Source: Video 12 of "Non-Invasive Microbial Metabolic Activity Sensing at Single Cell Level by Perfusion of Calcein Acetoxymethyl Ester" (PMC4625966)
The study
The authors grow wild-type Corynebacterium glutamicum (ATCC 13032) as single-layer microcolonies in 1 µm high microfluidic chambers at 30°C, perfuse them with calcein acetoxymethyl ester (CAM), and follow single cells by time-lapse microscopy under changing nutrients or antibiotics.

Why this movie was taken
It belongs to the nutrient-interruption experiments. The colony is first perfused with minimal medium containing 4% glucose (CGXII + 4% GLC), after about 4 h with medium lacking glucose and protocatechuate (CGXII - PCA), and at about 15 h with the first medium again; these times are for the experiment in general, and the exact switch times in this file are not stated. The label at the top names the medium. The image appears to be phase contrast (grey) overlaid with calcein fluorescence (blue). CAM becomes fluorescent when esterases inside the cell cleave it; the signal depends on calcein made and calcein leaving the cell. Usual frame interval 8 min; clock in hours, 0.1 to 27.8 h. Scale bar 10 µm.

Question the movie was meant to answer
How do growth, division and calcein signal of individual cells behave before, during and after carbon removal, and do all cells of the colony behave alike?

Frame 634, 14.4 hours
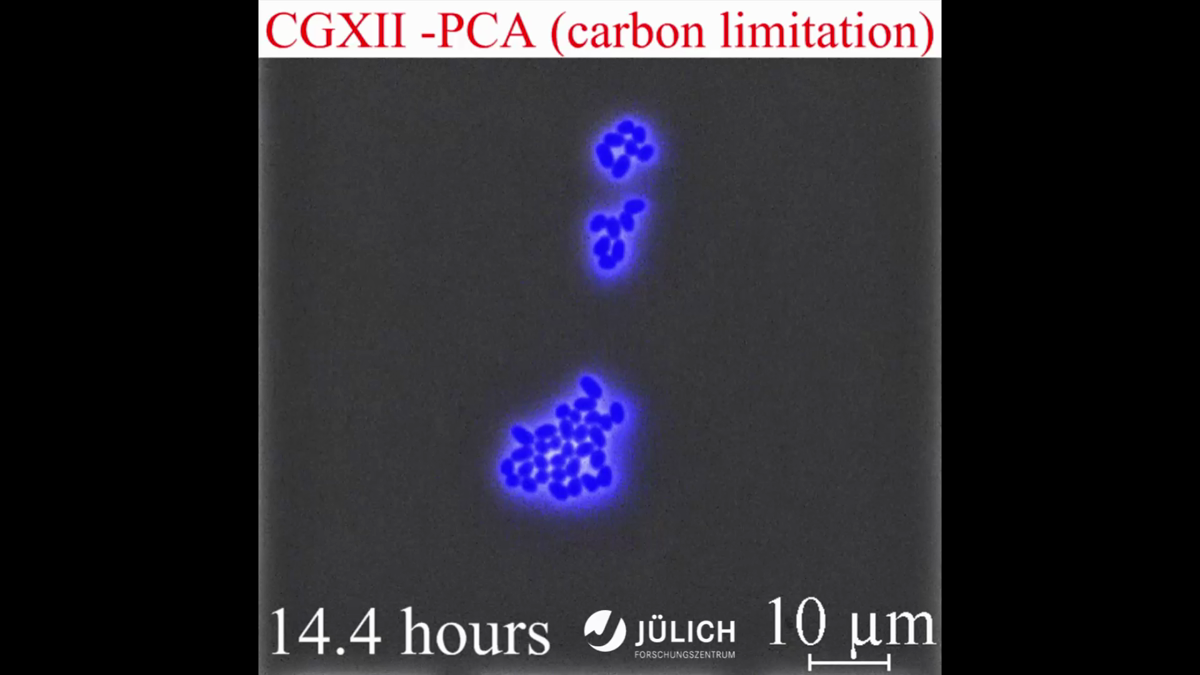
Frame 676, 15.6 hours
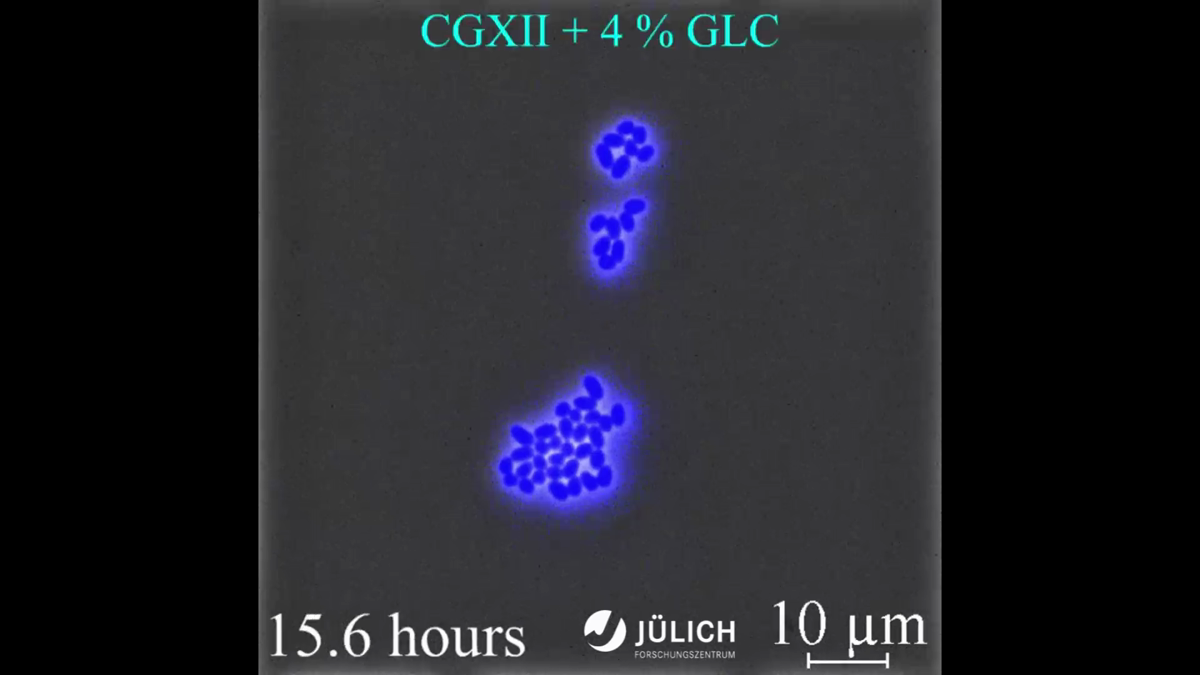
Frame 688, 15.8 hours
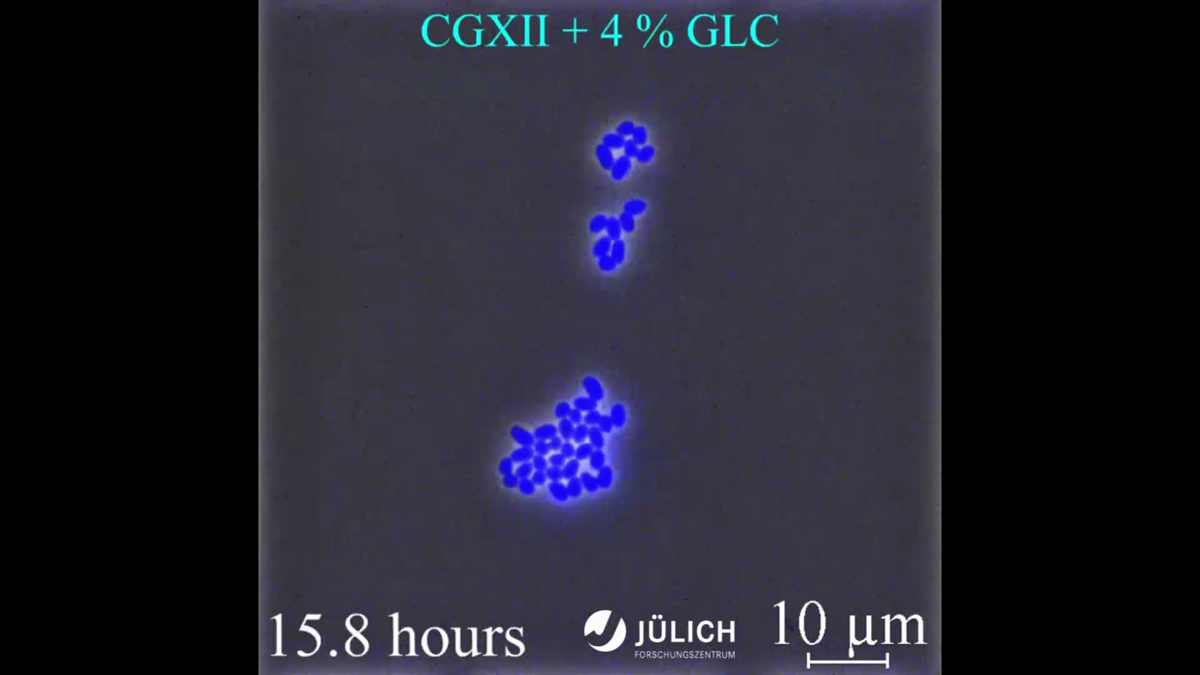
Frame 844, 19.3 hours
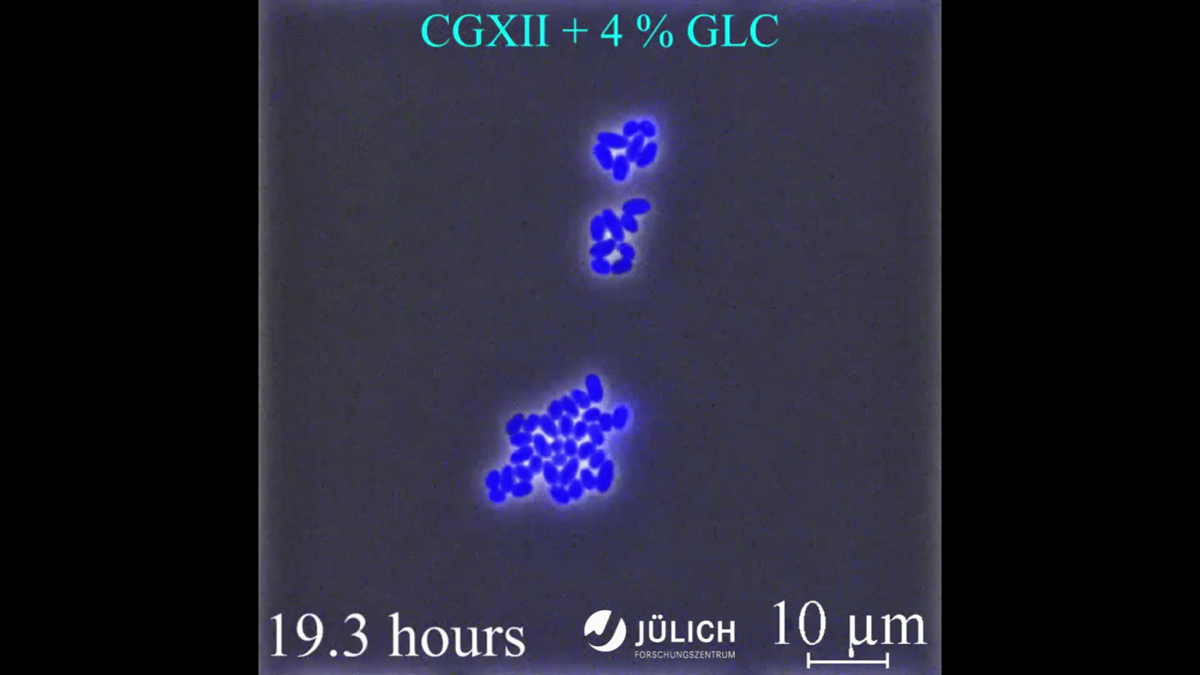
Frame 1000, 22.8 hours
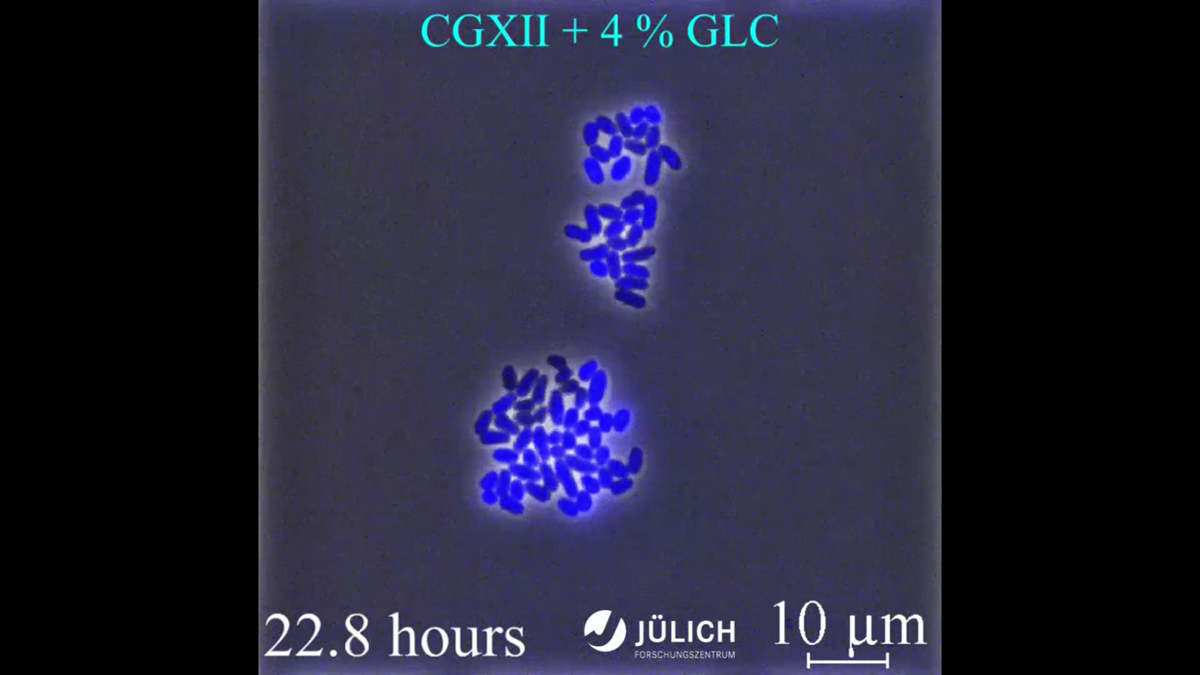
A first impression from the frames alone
Calcein loss after refeeding looks reversible: single cells dim, return to saturation and may dim again. Seen: lower-left margin cells look duller at 15.8-16.1 h but are saturated again by 16.9 h. In the nearer group, a margin cell is dim at 18.5 h, the cells in its place are saturated at 19.2-19.3 h, and a cell there is dim again at 20.0 h. The notes treat clearance as one-way. Inference: export, or the energy that drives it, may switch on in failed or pulsed attempts before lasting recovery. Membrane leakage followed by resealing, septal thinning or a focus change could also dim a cell briefly. Cell identity was followed only across sparse frames.

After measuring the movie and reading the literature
Refed bacteria dim, then brighten again
After glucose returns, two non-dividing edge cells briefly dim a little, a class of cells whose loss and regain of dye the paper already plots, and in one unusual division both daughters suddenly dim and partly refill over about an hour.

What cannot be tested comes first: the overlay clips, so true calcein levels are hidden, and nothing here separates export, leakage and geometry.

Starved C. glutamicum empties itself of calcein when glucose returns. The first reader saw edge cells dim, recover and dim again, and suggested failed export pulses. Tracking shows real changes within cells, but from two different kinds of cell.

The lower-left pair keep their identity although they are pushed aside between frames 700 and 706. Core blue falls from 240 to 223 and 215 at frame 688 and is 238 and 230 by frame 730. With a fixed disc, the dip is clear in only one of the two. Neither visibly dims again before about frame 1180, and neither divides. The paper's Fig 9A marks both as blue non-dividing cells, and Fig 9C plots that class falling and climbing again. Its main climb comes about two hours later than this small rebound, so class and direction match, timing only loosely.

The near-group cell is dividing. It dims slightly, from 226 to 210, then snaps between frames 799 and 802 into daughters at 166 and 181. Forty-three other cells change by a median of -0.1, SD 2.0. Both daughters refill, to 221 and 230, without reaching saturation. One of the two falls again, to 196, and divides; the other does not. Cell replacement and focus are excluded.

Is this the routine cell cycle? The paper says daughters are dimmer than their mother and then brighten, but my counts support that only weakly. After refeeding about 16 of 57 unsaturated splits here, and 8 of 43 in S11, drop below 0.97. Only 2 of 17 followed daughters rise by more than 25, which fits this one event, and 0 of 2 rise in S11. At 0.78 it has the lowest ratio of 332 flagged splits. So the link in time to division is seen for one event; its cause is untested. Smaller, separated daughters, a brief leak at the snap, or a burst of export all remain open. A grey dip near 18.0 h in Fig 9C may be this event (inferred).

Export in repeated pulses is not supported: 0 of 2 pair cells dim twice, and the one daughter that does so dims around divisions. The observation is partly confirmed, and its main part, loss followed by regain in non-dividing cells, is already in the source paper. One large division step remains as a curiosity.

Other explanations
For the size of (b): geometry (smaller, rounder, separated daughters, less glare) about 40%; brief calcein leak at the snap about 25%; a burst of export or other change around division about 20%; unresolved rest. For: sudden, both sisters. Against all: one event, mother near clipping; against geometry and leak as general rules, most splits show little drop.
Pulsed export attempts (the reader's idea) about 5%: needs several dips per cell away from division; seen in 0 of 2 pair cells, and 1 of 2 daughters dims twice, with both dims linked to division. Not excluded, as clipping would hide pulses at higher levels.
Cell replacement: rejected for these four cells. Focus/display: rejected for (b). Codec key frames: unlikely for (b), as the step is at 802, after the key frame near 793. For (a), the 694 key frame and the 700-706 shift make the exact shape of a small dip less certain.

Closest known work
PMC4625966 (opened; the only paper opened): same movie and cells; plots drop and regain in non-dividing cells, states a drop at division. Left over: the unusually large drop and refilling at one first division after starvation, not discussed there though perhaps plotted. PMC4999543 (search abstract only): fast mechanical daughter separation in Actinobacteria. PMC6787898 (search abstract only): single-cell dye accumulation by flow cytometry.

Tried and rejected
First division script gave no output, rerun in 22 and 28. First S11 crop missed the colony, corrected in 28. The search of all dim margin cells after refeeding crashed, so how many cells rebound was not counted. A third cell (61,287 at frame 700) gave an apparent 206 -> 221 rebound, but it lies at an edge cell that splits around 703-706, so it was not counted. Tracking of edge cells after about 960 is unreliable. My first version of this report gave a disc value of 205 for the top pair cell; a check shows 216-218, corrected here. Five literature searches, no paper beyond the source opened.

